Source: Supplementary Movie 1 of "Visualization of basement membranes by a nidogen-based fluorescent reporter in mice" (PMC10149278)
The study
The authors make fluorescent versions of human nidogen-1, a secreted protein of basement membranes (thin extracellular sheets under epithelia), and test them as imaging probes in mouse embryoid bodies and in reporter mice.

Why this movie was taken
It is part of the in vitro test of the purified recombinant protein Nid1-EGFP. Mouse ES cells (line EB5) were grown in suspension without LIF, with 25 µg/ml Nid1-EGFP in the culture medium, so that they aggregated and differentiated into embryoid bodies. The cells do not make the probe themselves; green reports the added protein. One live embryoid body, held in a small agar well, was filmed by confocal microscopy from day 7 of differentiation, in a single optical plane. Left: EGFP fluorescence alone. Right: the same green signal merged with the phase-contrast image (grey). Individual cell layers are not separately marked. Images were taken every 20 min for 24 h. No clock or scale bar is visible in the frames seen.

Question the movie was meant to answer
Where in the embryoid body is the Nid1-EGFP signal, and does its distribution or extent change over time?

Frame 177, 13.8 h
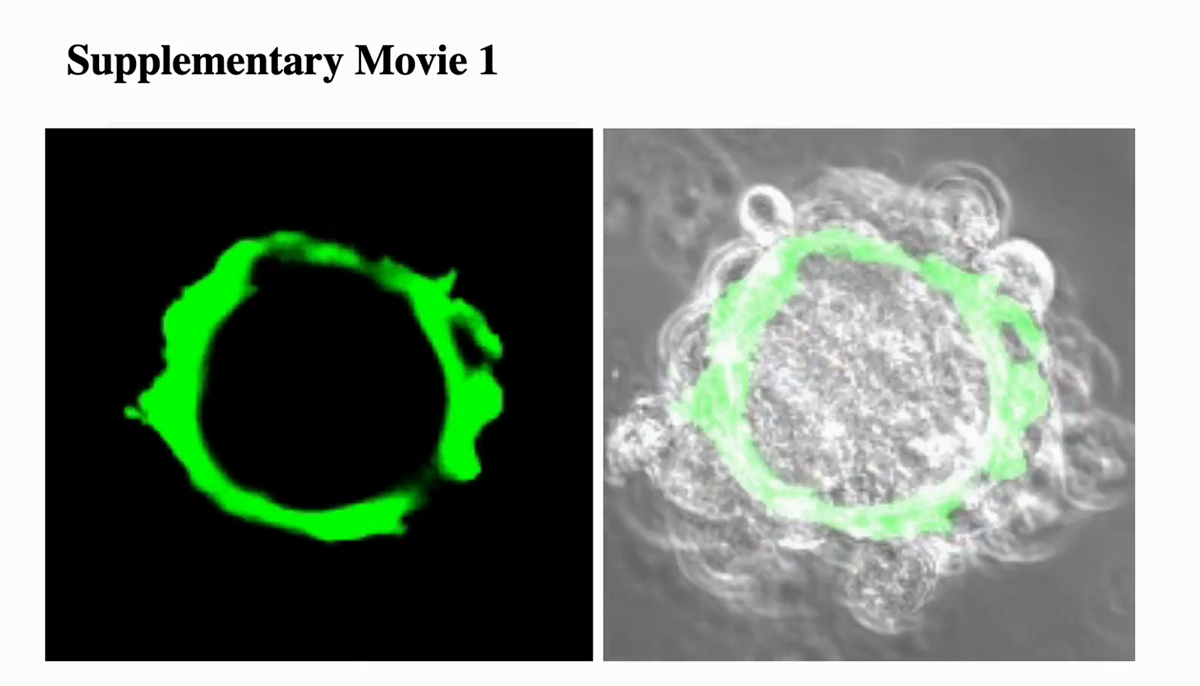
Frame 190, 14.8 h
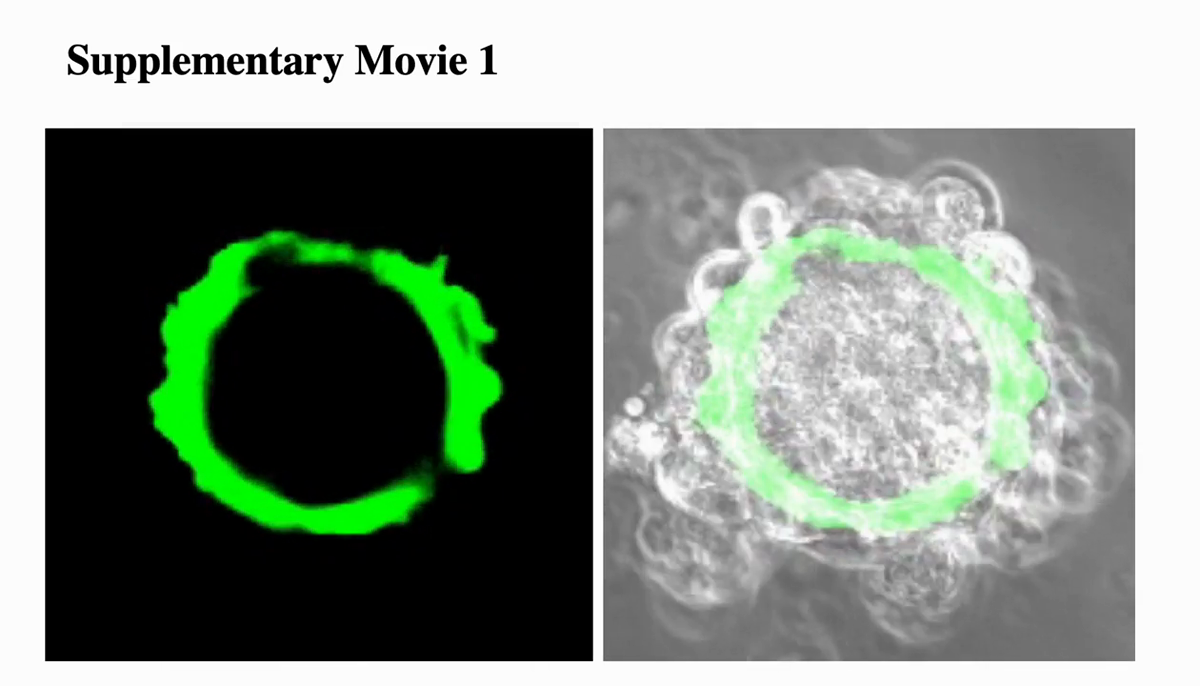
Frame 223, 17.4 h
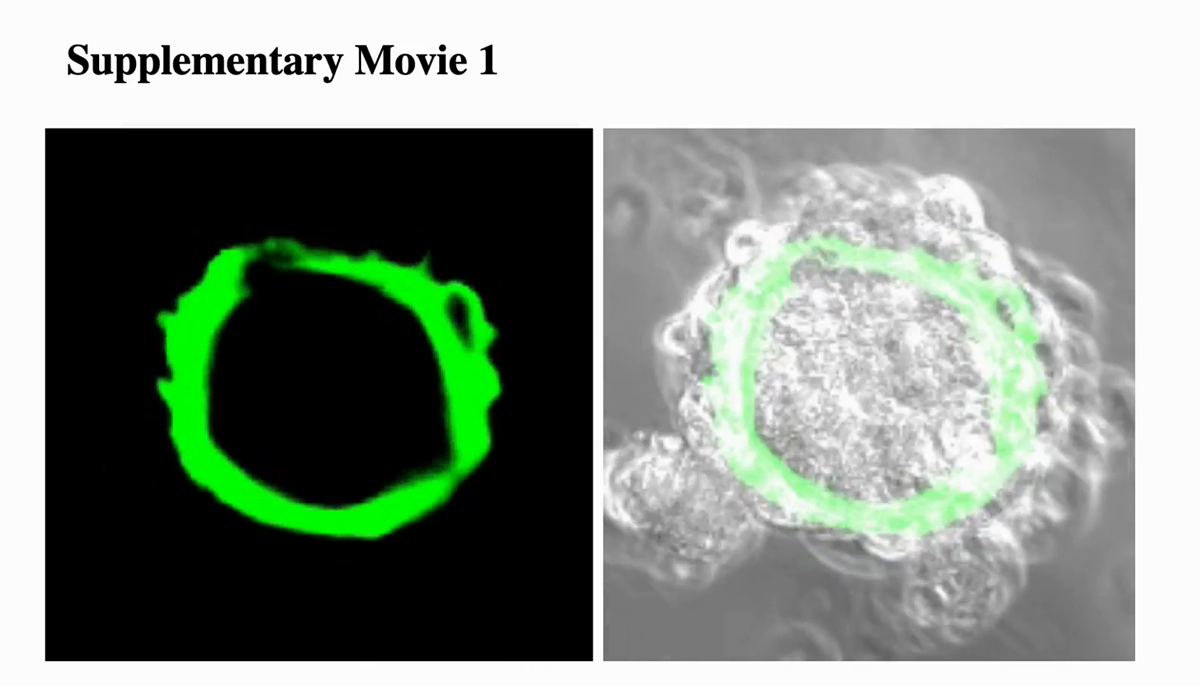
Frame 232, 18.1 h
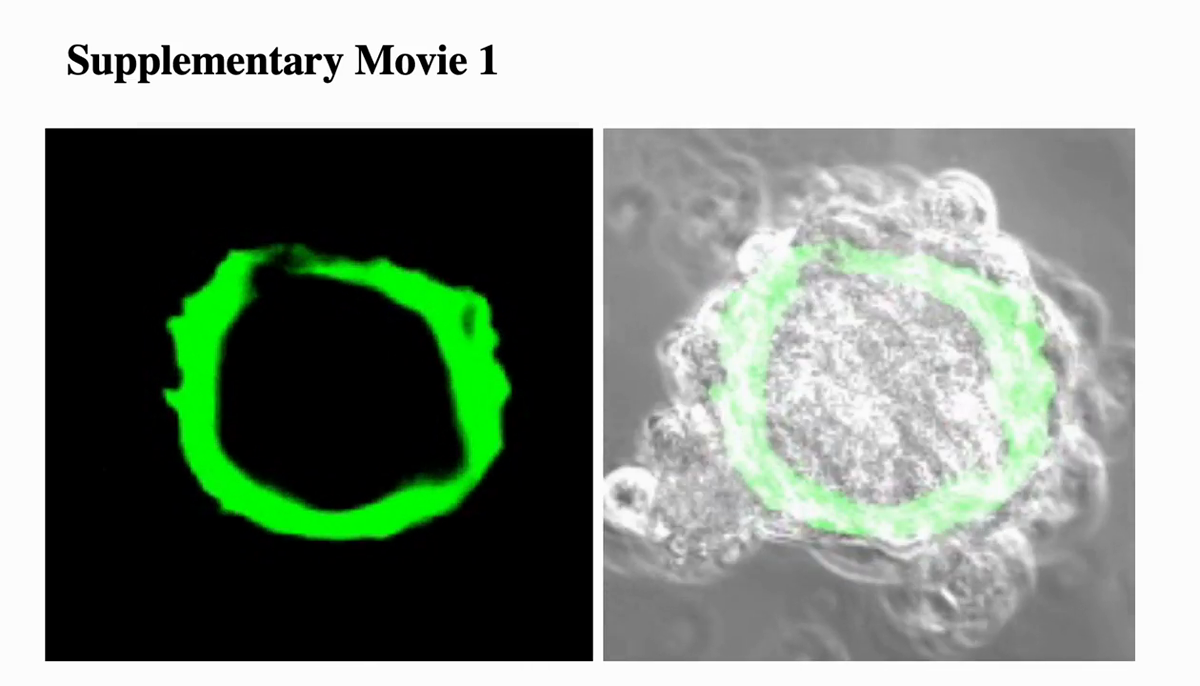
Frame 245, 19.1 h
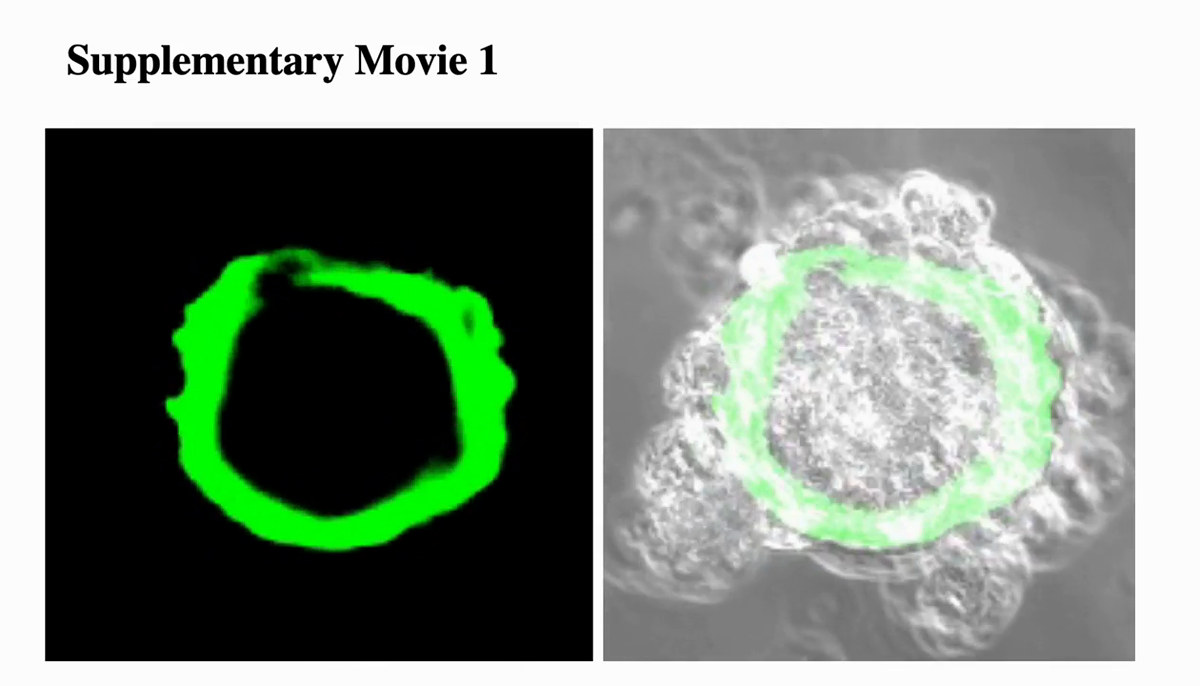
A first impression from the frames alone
One site in the ring stays weak and opens into a pocket while the ring closes elsewhere. Seen: the crest is nearly broken at about 3 h and well labelled at about 8.5-12.5 h. It turns mottled from about 13 h and stays the weakest stretch to 24 h, with an unlabelled pocket facing the core from about 19 h. Meanwhile the lower gaps close and the flanks stay bright. Known: regional basement-membrane breaching accompanies primitive-streak formation in the mouse embryo, and embryoid bodies can break symmetry. Inference: the site could be locally remodelled matrix, a cell crossing it, or a self-organised polarity site. A tilt that brings the opposite side into focus would also weaken the crest, so the breach reading is tentative.

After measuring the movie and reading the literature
One dim patch lingers in a sealing ring
In one filmed ball of stem cells, a short stretch at the top of its glowing matrix ring was often dimmer than the rest, and although a fold, thin patch or slanted cut would explain it, this single-plane movie cannot show whether the sheet was truly broken there.

What cannot be tested comes first. There is one embryoid body, one optical plane and a display clipped at both ends. No z-stack, second matrix stain, fate marker or protease inhibitor exists for it, so neither a hole in three dimensions nor its cause can be tested here.

An embryoid body has an outer endoderm and an inner epithelial core, with a basement membrane between them that takes up green nidogen. The first reader saw one place stay weak and open into a pocket while the ring closed elsewhere.

The weak place is there. From 15 h the dimmest point of the upper ring lies slightly left of the top in 28 of 28 images, and an early gap lay close by in 22 of 24 images from 0.7 to 8.3 h. Between them it was dimmest in only 1 of 19 images: the crest filled, and then a second site further right was the weak one in 9 of 9 images from 12 to 14.7 h before refilling. The reader merged the two.

The pocket did not appear at 19 h. The inner edge was notched in 37 of 37 sampled images, deepest at about 18-20 h and shallower at 24 h. A faint outer band usually bridges it, with the right limb apparently tucked beneath, as a fold or slanting sheet would look. Label at the site halved, recovered, halved and recovered again, so it is not a steady opening.

Is the site fixed to tissue? The test did not decide. It moved about 12° anticlockwise, the crest cells 21-24°, the lower cells hardly at all. Crest label changes more when crest texture changes more (rho 0.41, none of 59 shifts as high), but only 5 of the 10 largest label changes fall in the 10 worst texture intervals, and lower label follows crest texture just as well (0.49). Whole-field and core texture predict nothing, so simple refocus is unsupported. Shifting sections and local rearrangement remain inseparable.

My best account, inferred, is a thin, late-labelled or folded patch cut at varying angle (55%). Pure tilt or deformation is next (28%). A breach or crossing cell is possible (10%), but no crossing was seen and none was tracked.

The paper says only that the green area expanded. Its Fig. 2C shows the notch without comment, and a second, fixed body in Fig. 2B has gaps in collagen IV and probe. Perforations between these layers are known in mouse embryos; nothing here shows that this site is one. I did not open mmc2-4. What is left as new is one site's time course in one body.

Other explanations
(a) Tilt, roll or deformation with no lasting local defect, about 28%. For: crest weakens as the lower ring fills at about 12-13 h; crest and lower textures move differently, so motion is not a rigid in-plane turn; crest texture change goes with crest and lower label change. Against: notch in 37 of 37 samples; no sign of whole-body refocus; a plane through a closed shell should still cut a complete ring (geometry).
(b) Protease-driven breach, crossing cell or symmetry-breaking site, about 10%. For: label falls at the site while the rest of the ring rises; core-like texture in the notch at about 19-21 h. Against: 0 crossings seen by eye (cells were not tracked), label recovers twice after falling, a second site opened and refilled, no fate or matrix marker.
(c) Poor probe access or slow turnover over an intact membrane, about 7%. For: probe is added from outside. Against: label was strong there at 9-12 h.
Saturation exaggerates contrast under every reading but does not create the dim patch, which is itself unsaturated.

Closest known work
Nearest opened: PMC10149278, same body and same notch, shown in Fig. 2C but not discussed. Left as new: only the time course of one dim site and a second, transient one in this body.
PMC13326535 (opened by keyword, review): protease-dependent perforations between visceral endoderm and epiblast in the early mouse embryo, citing Kyprianou 2020 and Chen 2025. Same tissue layers; different in being embryos with protease dependence; no such link is shown here.
PMC11373592 (opened by keyword): cites posterior perforations before gastrulation; germ cells arise where membrane contact is lacking; no live imaging of one site in the passages read.
PMC11150132 (opened by keyword): embryoid body membrane deposition depends on Prickle1; staining, no live gap dynamics in the passages read.
Not available: PMC7308173 (Kyprianou 2020), PMC4174355 (Harunaga 2014), known only through the review. PMC9498339: abstract only, perforations under cancer spheroids.

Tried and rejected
Whole-body refocus as sole cause: no support (steady sharpness; whole-field rho 0.09). One steadily opening hole: label goes up and down, and a second site exists. Pocket first appearing at 19 h: notch in 37 of 37 samples. My earlier statement that the site travels with tissue: withdrawn, it moved about half as far as crest texture. My earlier statement that crest label and texture break together at 12.5-13.2 h: narrowed, the label change peaks at 12.2 h and the texture break at 12.5 h. Core tracking too poor (correlation about 0.3). One wasted lookup.

